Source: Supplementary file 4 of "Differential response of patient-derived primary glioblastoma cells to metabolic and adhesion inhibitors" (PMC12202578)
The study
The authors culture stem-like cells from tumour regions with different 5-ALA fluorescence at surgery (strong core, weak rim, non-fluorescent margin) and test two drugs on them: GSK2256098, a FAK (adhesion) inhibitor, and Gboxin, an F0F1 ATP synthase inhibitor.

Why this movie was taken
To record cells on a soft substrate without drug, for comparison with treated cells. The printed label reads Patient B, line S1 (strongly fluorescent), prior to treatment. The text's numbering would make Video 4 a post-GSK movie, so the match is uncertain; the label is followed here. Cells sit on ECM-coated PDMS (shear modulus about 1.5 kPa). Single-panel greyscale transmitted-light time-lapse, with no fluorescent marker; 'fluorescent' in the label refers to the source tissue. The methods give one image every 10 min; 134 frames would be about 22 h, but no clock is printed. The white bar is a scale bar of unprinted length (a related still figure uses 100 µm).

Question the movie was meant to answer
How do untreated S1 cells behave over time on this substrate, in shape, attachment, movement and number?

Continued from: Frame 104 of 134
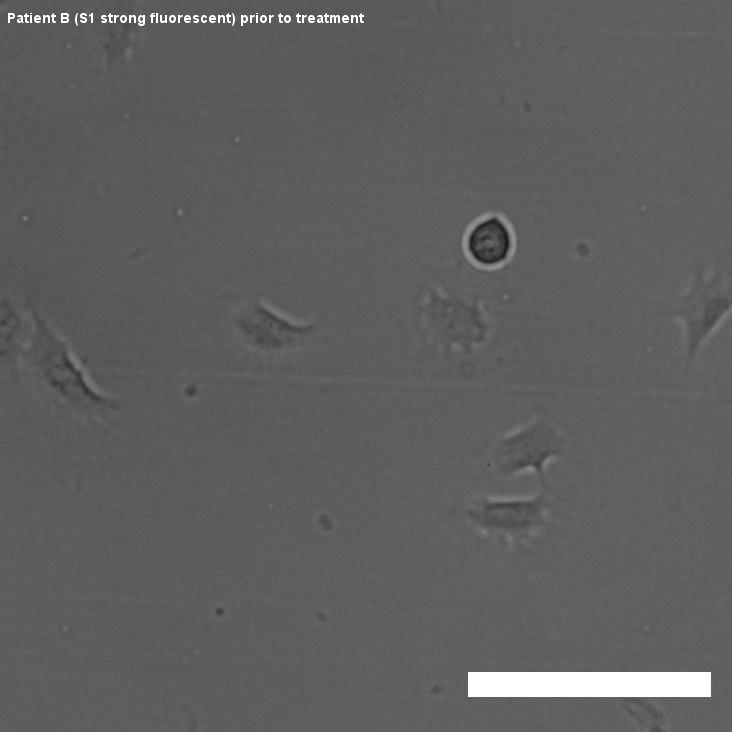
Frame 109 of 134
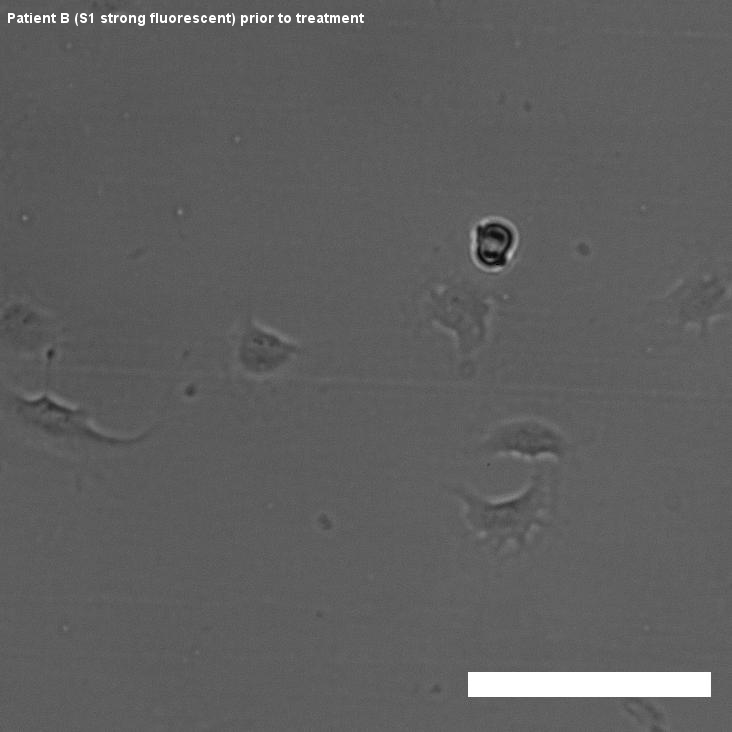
The knobbed cell is dividing, which settles that its rounding was mitotic and not detachment or death. A dark bar, almost certainly the metaphase plate seen edge-on, is clear inside the sphere by frame 106. It turns from diagonal to nearly horizontal by frame 107, probably as cortical dynein pulls on astral microtubules and rotates the spindle. By frame 109 two bars lie apart, so anaphase began within the last frame interval (about 10 min at the assumed rate): separase has presumably cut cohesin after APC/C activation. The outline turns lumpy at the same time, probably blebbing as cortical tension becomes uneven before cytokinesis.

The left spindle and the disc now part. They touch until frame 106; then the spindle moves down, extending a long right-hand process, and a thin, knobbed strand is drawn out between them. The spindle's edge peaks beneath it, suggesting tension on a contact that had not yet let go. The disc slides back fully into view, and the first division's upper daughter slips out through the top.

The second division's lower daughter and the spiky cell bow further apart, and their narrow link fades by frame 109.

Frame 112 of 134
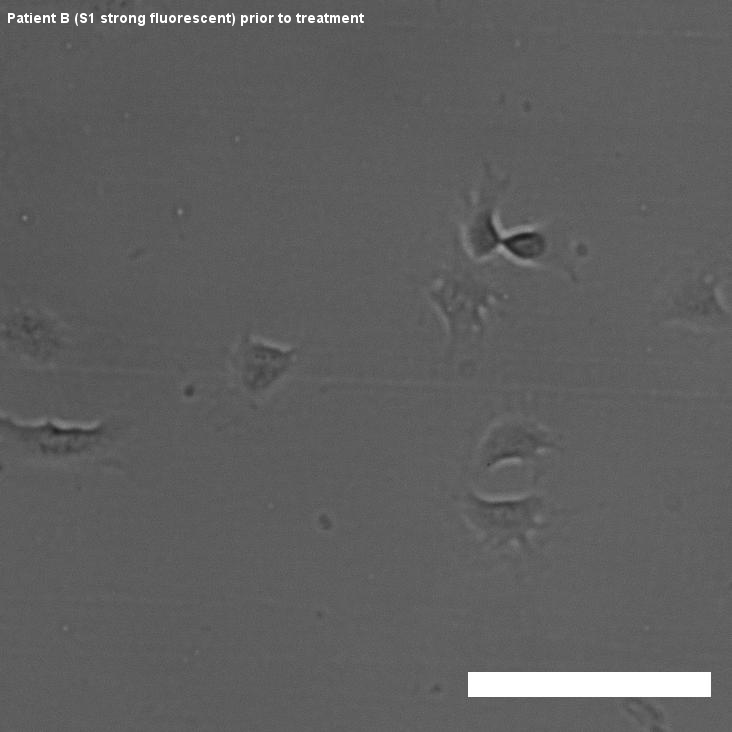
The knobbed cell completes cytokinesis, the third division in this movie and further evidence that its long immobility was not failing health. By frame 110 a cleft separates two rounded bodies, so an actomyosin ring has presumably constricted within about 10 min at the assumed rate. The daughters lie side by side, although the separating bars had been stacked vertically; the pair probably swung round on its few remaining attachments. Re-spreading is asynchronous: the left daughter flattens first while the right stays compact. By frame 112 both have put out processes, the left upward and the right outward, away from a pinched junction that is probably the cytokinetic bridge. Reforming adhesions would let them pull against it; abscission is not yet visible.

The left spindle withdraws its right-hand process over three frames and shifts down. The knobbed strand to the disc disappears by frame 110, so that link was brief. The second division's lower daughter slides left, and its edge still curves around the gap to the spiky cell, whose own facing edge straightens.

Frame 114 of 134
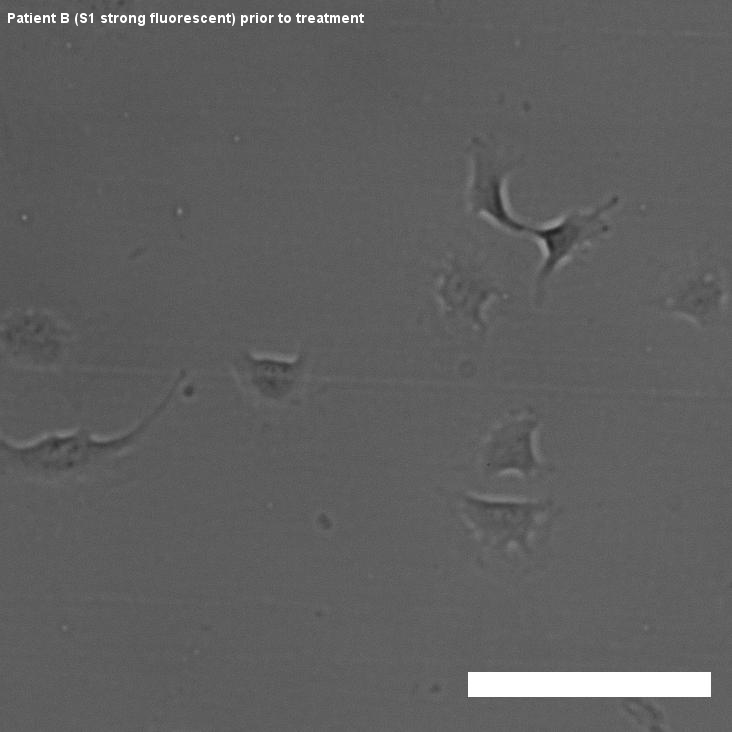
The third division's daughters now pull apart, and the right one catches up in re-spreading. In one frame (about 10 min at the assumed rate) it turns from a smooth oval into a wedge with a fan of knobbed protrusions on its free side. By frame 114 the fan has resolved into two main arms, probably as some tips formed adhesions and others were withdrawn. The left daughter lengthens upward, and the pinched junction is drawn into a short, dark strand with concave edges leading into it. This suggests that both cells pull on an intact cytokinetic bridge, so abscission has probably not occurred. Their old neighbour stays put as they move away.

The left spindle regrows a right-hand process, longer at each frame, so the withdrawal at frame 112 was temporary. The middle cell contracts to an oval and regains a taut edge within two frames. The second division's lower daughter gains a second concave edge facing away from the gap, suggesting new anchor points on that side.

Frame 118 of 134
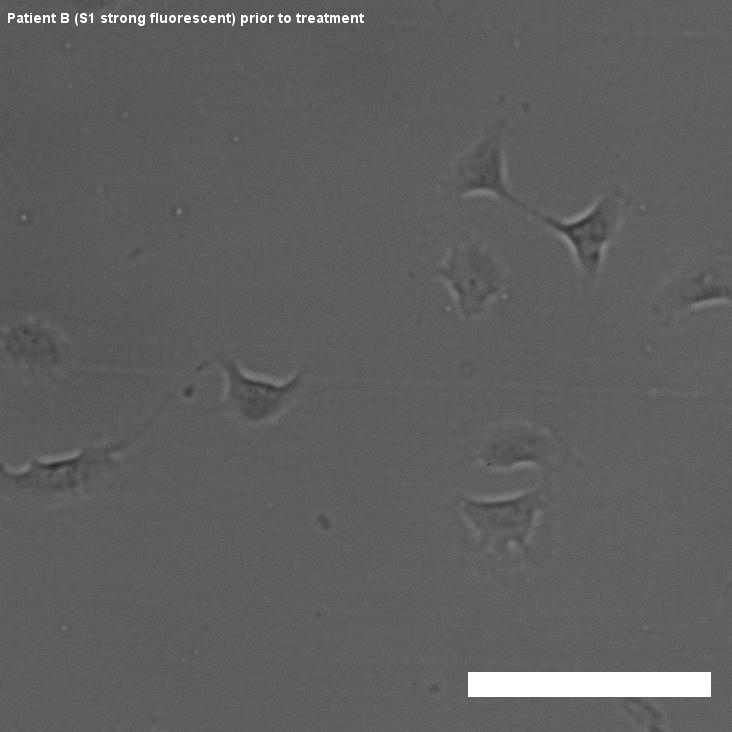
The third division's daughters keep pulling apart without visibly separating: the short, dark junction becomes a long, thin strand over about 40 min at the assumed rate, still continuous at frame 118. If it is the cytokinetic bridge, the daughters are migrating well before abscission, drawing it out through tension on their new adhesions. The left daughter broadens into a concave-edged triangle as it shifts up, while the right one lengthens, then shortens its lower arm and becomes compact and three-cornered.

The left spindle's right-hand process stops growing and thins to a fine strand while the cell body shifts down, suggesting that cytoplasm withdraws while the tip stays attached. The middle cell sends a thin, arched process toward that tip by frame 118; they appear to meet, though simple overlap is possible.

The second division's lower daughter loses its outer concave edge and flattens sideways, so those anchor points were temporary. It then regains a narrow link to the spiky cell around one end of their gap. No new division is visible.

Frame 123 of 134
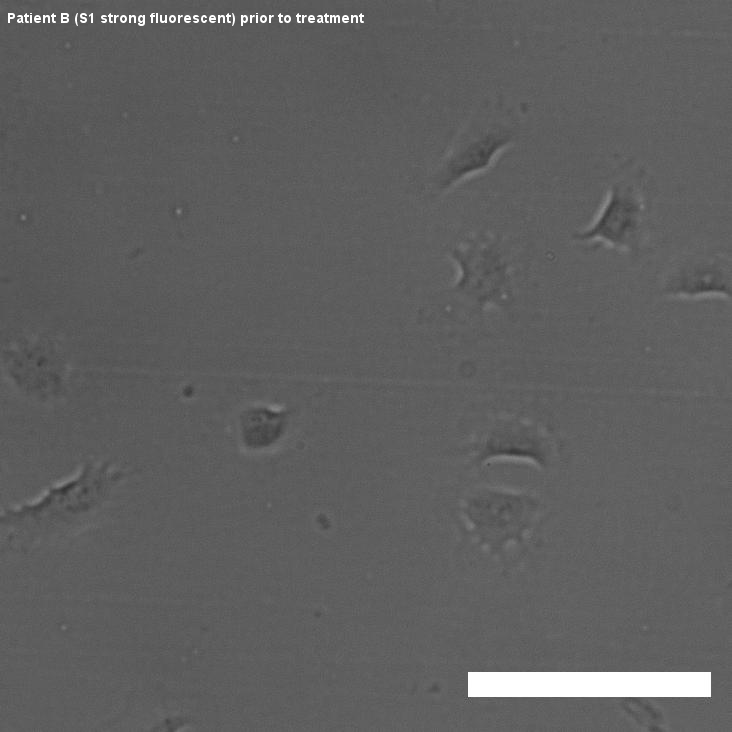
The third division's daughters lose their visible connection: the strand is still faintly present at frame 119 and gone by frame 120, about 100 min after cytokinesis at the assumed rate. Abscission or tension-driven breakage of the bridge could explain this; without a visible midbody, withdrawal of overlapping processes remains possible. Both cells reshape at once, as expected when a shared pull is lost. The left becomes a diagonal spindle, while the right narrows and compacts before re-spreading with a process pointing back toward its sister.

The middle cell's arched process is gone by frame 119, so its meeting with the left spindle was brief. The spindle's strand then shortens and thickens as it recoils, and short fingers replace it. The middle cell compacts to a rounded body but keeps a taut edge and little refractility, favouring contraction over mitosis so far.

The second division's lower daughter and the spiky cell lose their link again; the upper of the two keeps a taut edge while the other flattens into a disc. No new division is visible.

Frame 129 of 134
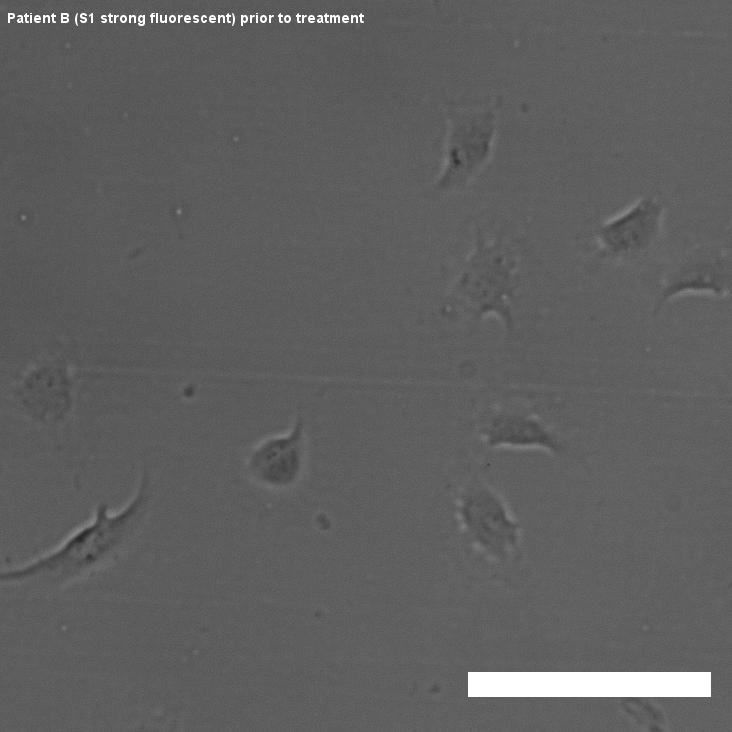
The middle cell and the left spindle now move by dragging their bodies away from anchored tips. The middle cell shifts down by less than a body length over about an hour at the assumed rate. Its upper corner stays almost fixed and is drawn into a thin tail, so the tail lengthens mainly because the body leaves, and the taut edge beside it is the rear. This migration without division or refractile rounding further supports contraction over mitosis.

The spindle replaces its fingers with one curved process by frame 125, then slides down and right, sideways to its long axis. A faint sheet, probably a lamella, leads, while the taut side trails and peaks where the matrix probably still holds it.

The third division's daughters stay separate: the right one withdraws the process toward its sister, while the left broadens upward. Their old neighbour loses its left-hand arc and forms one below. The second division's lower daughter and the spiky cell do not reconnect: the lower of the pair briefly gains a taut facing edge, then turns into a narrow oval. No division is visible.

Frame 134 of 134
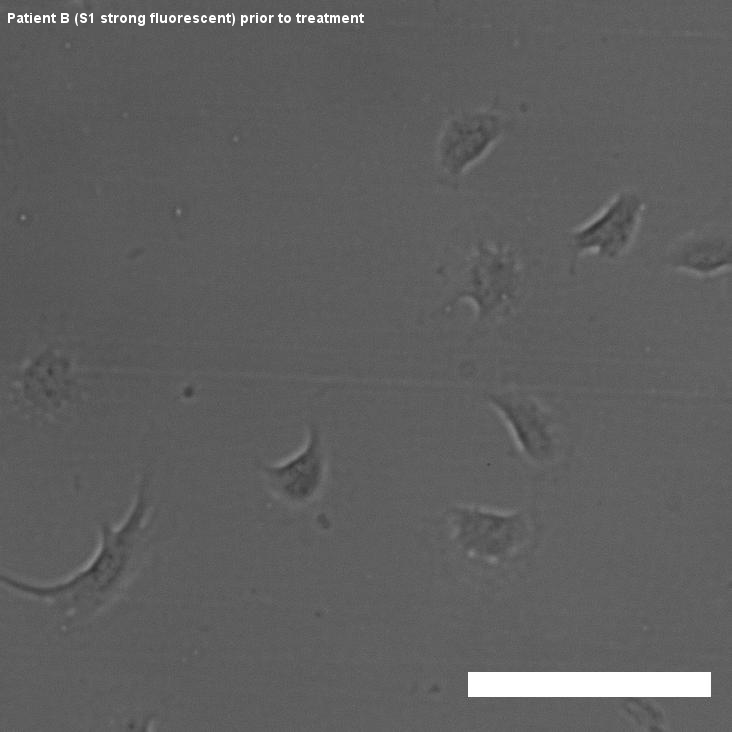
The cells end the recording reshaping their tension-bearing edges faster than most bodies move. The middle cell turns its single-tailed rear into a concave edge between two tips: a left corner appears by frame 130 and sharpens by frame 132, probably a new or persisting adhesion, while the body shifts slightly down and right. The left spindle bends more deeply as its lower sheet widens, fitting protrusion on one side and myosin tension on the other.

The third division's right daughter drifts left behind a pointed process that shortens by frame 134, while the left one changes outline almost every frame with little travel. Their old neighbour's arc moves to its lower left. In the second-division pair, the lower cell broadens behind a taut facing edge, but no link reforms.

No division is visible here. Overall, this culture shows three completed divisions, no clear death and reversible shape changes. Movement was not only exploratory: the left spindle travelled steadily down by about 80 µm between frames 104 and 134, and the middle cell by a little over 50 µm in the last 4 h, if the scale bar is 100 µm. That fits active adhesion turnover and contractility, although neither FAK activity nor ATP supply was measured.

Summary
These stem-like glioblastoma cells probably hold the matrix through integrin adhesions, push out actin-driven edges and pull back with myosin. Times assume 10 min per frame and distances a 100 µm scale bar. In the first 8 h the cells stretched, compacted and re-spread while most bodies travelled less than about 30 µm. Reach and recoil of processes continued to the end, about 22 h. Individual processes were short-lived, but body movement could persist: the left spindle ran up and left by about 75 µm in 4 h (frames 68–92), turned, and then travelled steadily down by over 80 µm (frames 104–134). The middle cell also moved down in the second half, part of the way behind anchored tips.

Three cells divided, at about 9 h (frame 54), 12 h (frame 73) and 18 h (frame 110). Each became a refractile sphere for about 40, 40 and 70 min, split, and began re-spreading within about 10–20 min of splitting. Two were caught withdrawing knob-tipped arms one frame before rounding. The last mother had stayed put for about 17 h; a probable metaphase plate and separating bars made its mitosis clear. Daughters pulled apart on strands that were later lost. Other cells compacted strongly without dividing, so compaction alone did not mark mitosis. Contacts between cells were mostly brief, though some pairs stayed close or touched repeatedly.

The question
Untreated cells stayed attached and changed shape reversibly. Many explored locally, but the left spindle, the middle cell and most daughters travelled more than a body length. Frames 1, 68, 92 and 134 show the shape changes and displacement; 48–56, 68–76 and 101–112 show the divisions. Seven fully visible cells became nine (some cut by the border) despite three divisions, because the first division's upper daughter left through the top. No clear death occurred. By contrast, the paper's movie labelled as the same line after Gboxin gathers dark, compact bodies that stay rounded, so this movie at least fits its untreated label; no post-GSK movie was compared.

The movie answers clearly for shape and division in this field, but only partly overall. Attachment is inferred without an adhesion marker, and one small field may not represent S1. The label's uncertain match and assumed timing also limit its use as a baseline.

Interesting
1. Daughters outran their mothers in all three divisions. Mothers moved about 4–10 µm net in the 4 h before splitting; daughters moved about 15–70 µm in the 4 h after. The knobbed cell's daughters covered most of their distance in the first 80 min, while still joined. Mitosis may reset adhesions and release a stationary cell, or re-spreading sisters may simply push and pull apart; division is not required, as the middle cell moved just over 50 µm in 4 h without it. The difference is clear, the cause a guess from three cases. Track many mother–daughter sets with labelled paxillin and a cell-cycle reporter.

2. All three pairs moved apart on strands, lost about 50–100 min after splitting (frames 61, 79 and 120). If these were cytokinetic bridges, migration precedes abscission. In HeLa cells, bridge tension delays abscission (PMC9730121); in fibroblasts, migration can tear a bridge, more slowly on soft matrix, and FAK signalling helps recruit the normal abscission machinery (PMC5823655). A FAK inhibitor might therefore change strand lifetime. I am fairly confident of the strands, less so of their identity. Image tubulin and CEP55 or MKLP1, with and without the inhibitor.

3. The second division's lower daughter and the spiky cell formed facing curved edges around a gap (frames 97–112), repeatedly gaining and losing a narrow link. They may pull on each other through contacts or the deformable substrate; independent contraction is equally possible. My confidence is low. Combine traction-force microscopy with junction markers, then cut the link by laser and see whether both edges relax.

